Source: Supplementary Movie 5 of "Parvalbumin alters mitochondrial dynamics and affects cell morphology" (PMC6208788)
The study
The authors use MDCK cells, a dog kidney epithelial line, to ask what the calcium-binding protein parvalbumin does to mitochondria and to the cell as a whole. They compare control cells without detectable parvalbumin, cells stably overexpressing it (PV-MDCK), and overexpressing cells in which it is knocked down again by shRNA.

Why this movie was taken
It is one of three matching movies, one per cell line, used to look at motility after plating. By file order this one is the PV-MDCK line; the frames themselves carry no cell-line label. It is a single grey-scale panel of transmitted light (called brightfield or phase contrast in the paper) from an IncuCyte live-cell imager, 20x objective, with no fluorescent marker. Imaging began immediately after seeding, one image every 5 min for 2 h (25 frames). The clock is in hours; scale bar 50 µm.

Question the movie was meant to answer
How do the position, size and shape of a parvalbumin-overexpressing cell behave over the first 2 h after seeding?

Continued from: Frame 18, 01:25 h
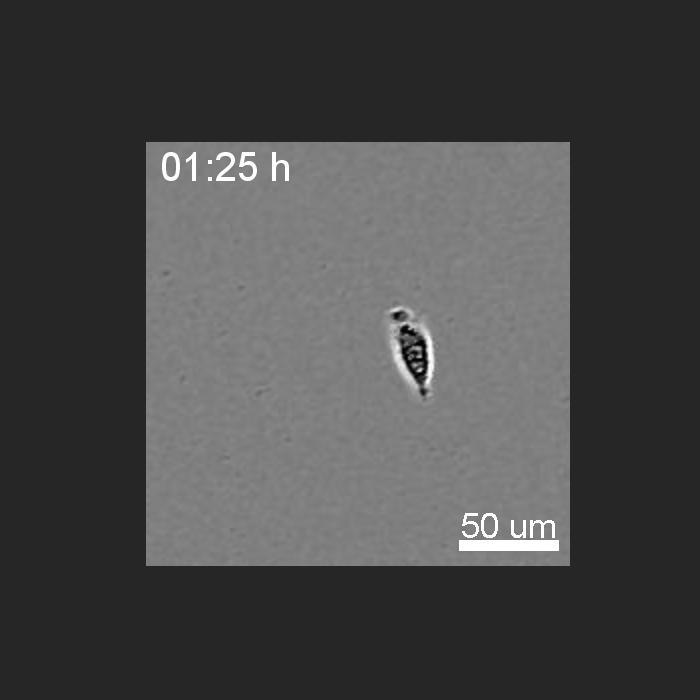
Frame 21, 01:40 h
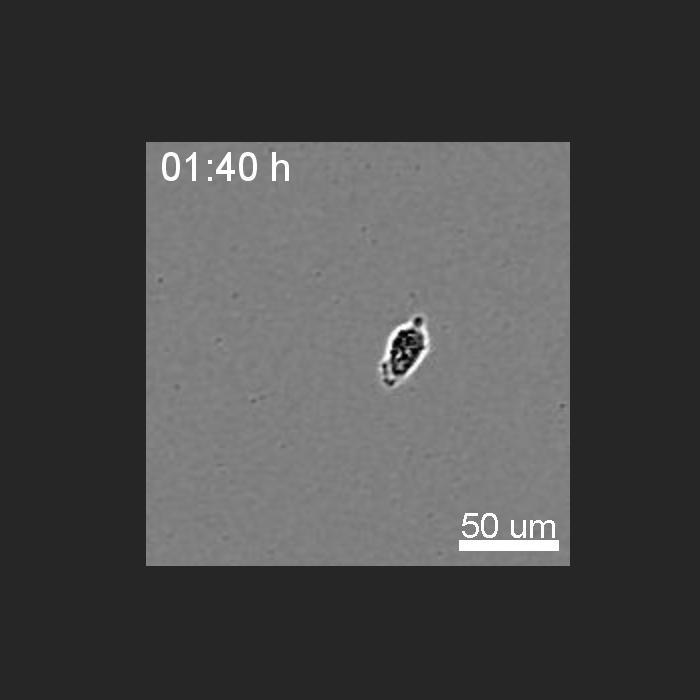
The cell repeats its earlier failure: a foothold grows, lets go, and a new axis forms elsewhere. At first the spindle persists and, by 01:30, the cell covers its largest area so far, its outline some 40% above the start. The leading knob broadens into a dark foot about 7 µm wide, while the opposite lobe merges into a blunt, granular end; the body hardly moves against the background specks. Then the foot vanishes within one 5 min step, and that end of the cell withdraws by about 24 µm. The body rounds to about 18 µm across and shifts roughly 9 µm away from it, as in the 01:05 recoil, and a skirt appears at the opposite end. Myosin tension probably broke the foot's adhesions, so the anchored tip I proposed at 01:25 did not hold.

The cell next stretches to about 24 by 14 µm, its axis some 30–45° from the old spindle's. The skirt gives way to a small knob near its former corner, perhaps a remaining attachment. A new thin skirt with dark spots forms well to one side of the old foot, and the body shifts 5–6 µm toward it. Rotation could contribute. Net travel over 15 min is only about 4 µm: vigorous remodelling, little migration.

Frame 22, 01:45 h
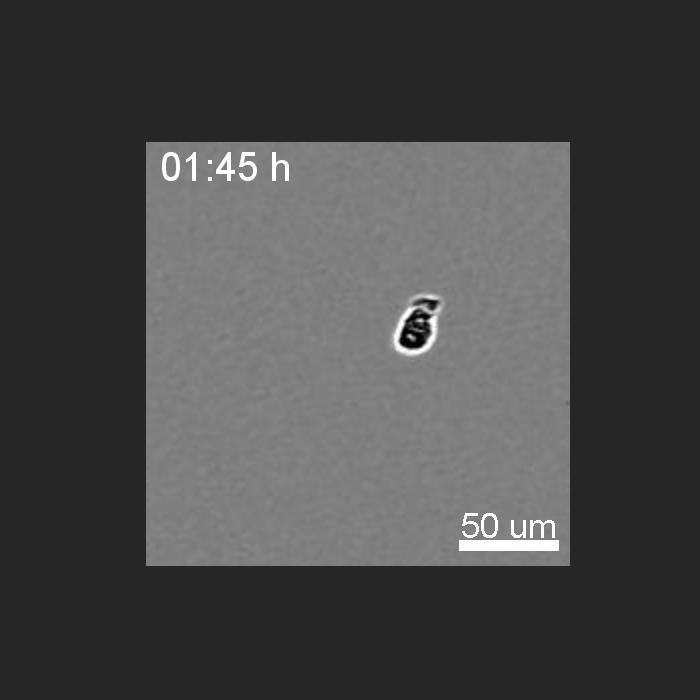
The cell reverses its front and rear again, but this time along an axis it mostly keeps. The thin skirt that looked like a new front at 01:40 is gone. That end is now smooth and blunt under a thick halo, having withdrawn about 17 µm relative to the faint background specks. At the other end, the small knob is replaced by a dark cap about 13 µm wide, joined by a paler neck and reaching some 6–7 µm beyond the knob's old position. The knob was probably a real foothold from which an actin-rich lamella grew while myosin tension pulled the skirt's weaker adhesions loose, although a bleb or a half-turn of the cell could look similar.

The body moves about 9 µm toward the cap after allowing for roughly 3 µm of speck shift. Rear withdrawal exceeds front advance, so contraction probably drove most of this step. The body shortens slightly, to about 21 by 15 µm, with no lasting spreading; a focus change may thicken the halo.

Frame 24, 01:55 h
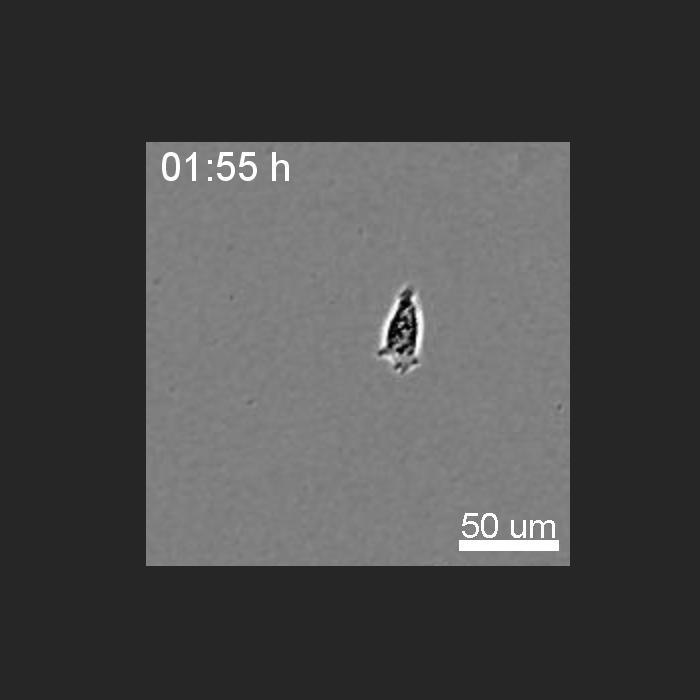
The cell finishes its advance along the 01:45 axis, then stretches between two active ends. By 01:50 the body moves about 9 µm, relative to background specks, into the place held by the dark cap. This supports the cap as a real leading foothold, although a half-turn could look similar. The formerly blunt end now bears a knobbed skirt reaching about where its edge had been, probably trailing membrane still attached, or new lamella.

By 01:55 the skirt persists and reaches about 5 µm further, which favours active actin-driven protrusion over simple retraction remnants. A dark, pointed process forms at the other end. Tip-to-tip length rises from about 34 to 42 µm, the axis swings by some 20–25°, and the body centre slips back 6–7 µm, leaving net travel of only 3–4 µm.

Granular texture and a halo confined mainly to tapering flanks suggest a flatter cell under tension between two anchors. Similar spindles collapsed at 01:05 and before 01:40, so stable spreading is not yet shown.

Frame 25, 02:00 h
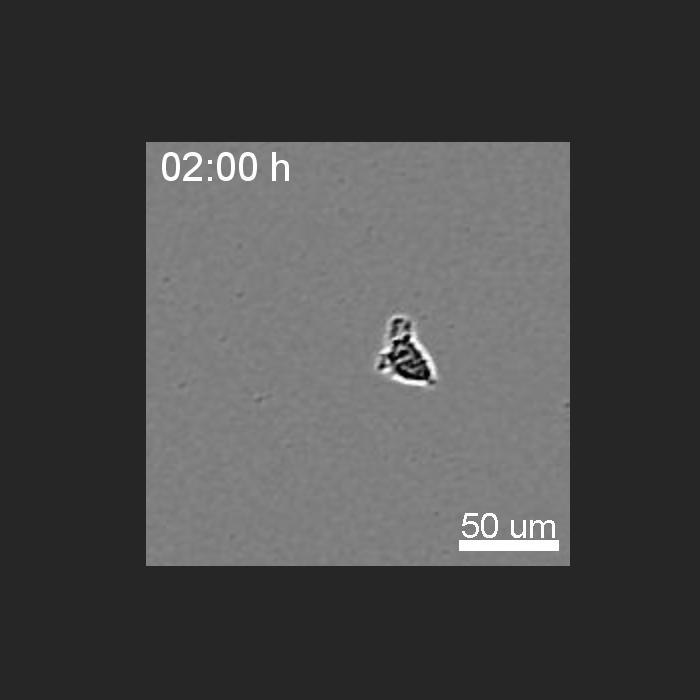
The cell lets go of its pointed end and pulls itself onto the end that carried the knobbed skirt. Relative to background specks, which shift about 4 µm, the old tip withdraws about 16 µm while the opposite edge advances about 8 µm, so contraction again outpaces protrusion. The dark body moves some 16–18 µm and now covers the skirt's former place. This supports the skirt as active lamella with real footholds, but one of the two anchors I proposed at 01:55 did not hold.

A pale, dark-rimmed lobe about 9 µm wide now trails over ground the body occupied before; it is probably thin membrane left behind, though a new protrusion or bleb is possible. With side knobs and a dark opposite tip, it gives the cell three corners, and straight haloed edges between them suggest tension.

After 2 h the cell still changes shape and position vigorously, without a lasting front or clear spreading. Whether parvalbumin causes this needs the matching cell lines.

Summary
A freshly plated MDCK cell must turn weak contacts into adhesions that withstand its own contraction. Actin assembly probably drives its protrusions and myosin tension their withdrawal, though neither molecule, adhesions nor calcium is visible.

The cell starts compact, about 14 µm across. It elongates at 00:05, rounds by 00:10, and until 00:40 swaps thin skirts and knobs around its rim without holding a front. From 00:20 to 00:40 the body shuttles back and forth along roughly one line in steps of about 6–10 µm, once moving onto its own skirt (00:35). From 00:45 it looks flatter and stretches between opposite ends, but the axis collapses at 01:05. It rebuilds into a spindle about 44 µm from tip to tip at 01:25, covers its largest area at 01:30, collapses by 01:35, reverses at 01:45, stretches again by 01:55 and releases one end at 02:00.

Protrusion therefore works throughout, while footholds last only about 5–20 min. The very large apparent jumps before 00:50 were mostly stage motion; the cell's own early steps were about 2–10 µm, and rolling remains possible for some of them.

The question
The movie answers this for one cell. Shape changes repeatedly between compact, half-domed, spindle and three-cornered forms (00:30, 00:50, 01:25, 02:00). Position also changes: relative to specks on the substrate, steps of up to about 17 µm add up to some 160 µm, yet the cell ends only about 7–11 µm from where it began, and about 4 µm from its 01:25 position. Until 00:55 every step turns back on the one before. This is restless movement with little persistence. Size rises modestly and unevenly: the outline, halo included, averages about 690 µm² in the first nine frames and 820 µm² in the last nine, with a peak near 960 µm²; halo and focus limit this measure.

In the matching movies, taken as control and knockdown by file order, the single cells cover more area (about 1200–2300 and 1050–2400 µm²) and end about 70 and 100 µm or more from their start, keeping direction for longer. The control cell also alternates between spindle and three-cornered shapes, so shape change itself is not special to the overexpressing cell. Smaller area, repeated rounding and low persistence are what set it apart, but one cell per line cannot show that parvalbumin is responsible.

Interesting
1. The cell stretches and then collapses repeatedly (00:05–00:10, 01:00–01:05, 01:30–01:35, 01:55–02:00); at 01:35 one end withdraws about 24 µm within 5 min. Contraction may outgrow young adhesions. Confidence in the cycle is moderate, in the cause low. Traction microscopy with labelled paxillin, with and without a mild myosin inhibitor, would test whether force peaks before adhesions fail.

2. The cell reverses along similar axes and returns to ground it recently occupied (00:20–00:40, 01:05–01:20, 01:45–02:00). Surviving footholds or matrix deposits could guide the return; a weakly held cell rocking about one spot is also possible. Confidence in the reversals is moderate to high, in the cause low. Drift-corrected tracking of many cells, with adhesion and fibronectin imaging, could compare returns with a random walk.

3. Rounded lobes, some behind pale necks, occur beside thin skirts (00:10, 01:25, 01:45, 02:00). The cell may mix blebbing with lamellar protrusion. Confidence is low, because 5 min sampling hides their growth. Imaging membrane and actin every few seconds would show whether membrane leads actin, as in blebs, or advances with it.

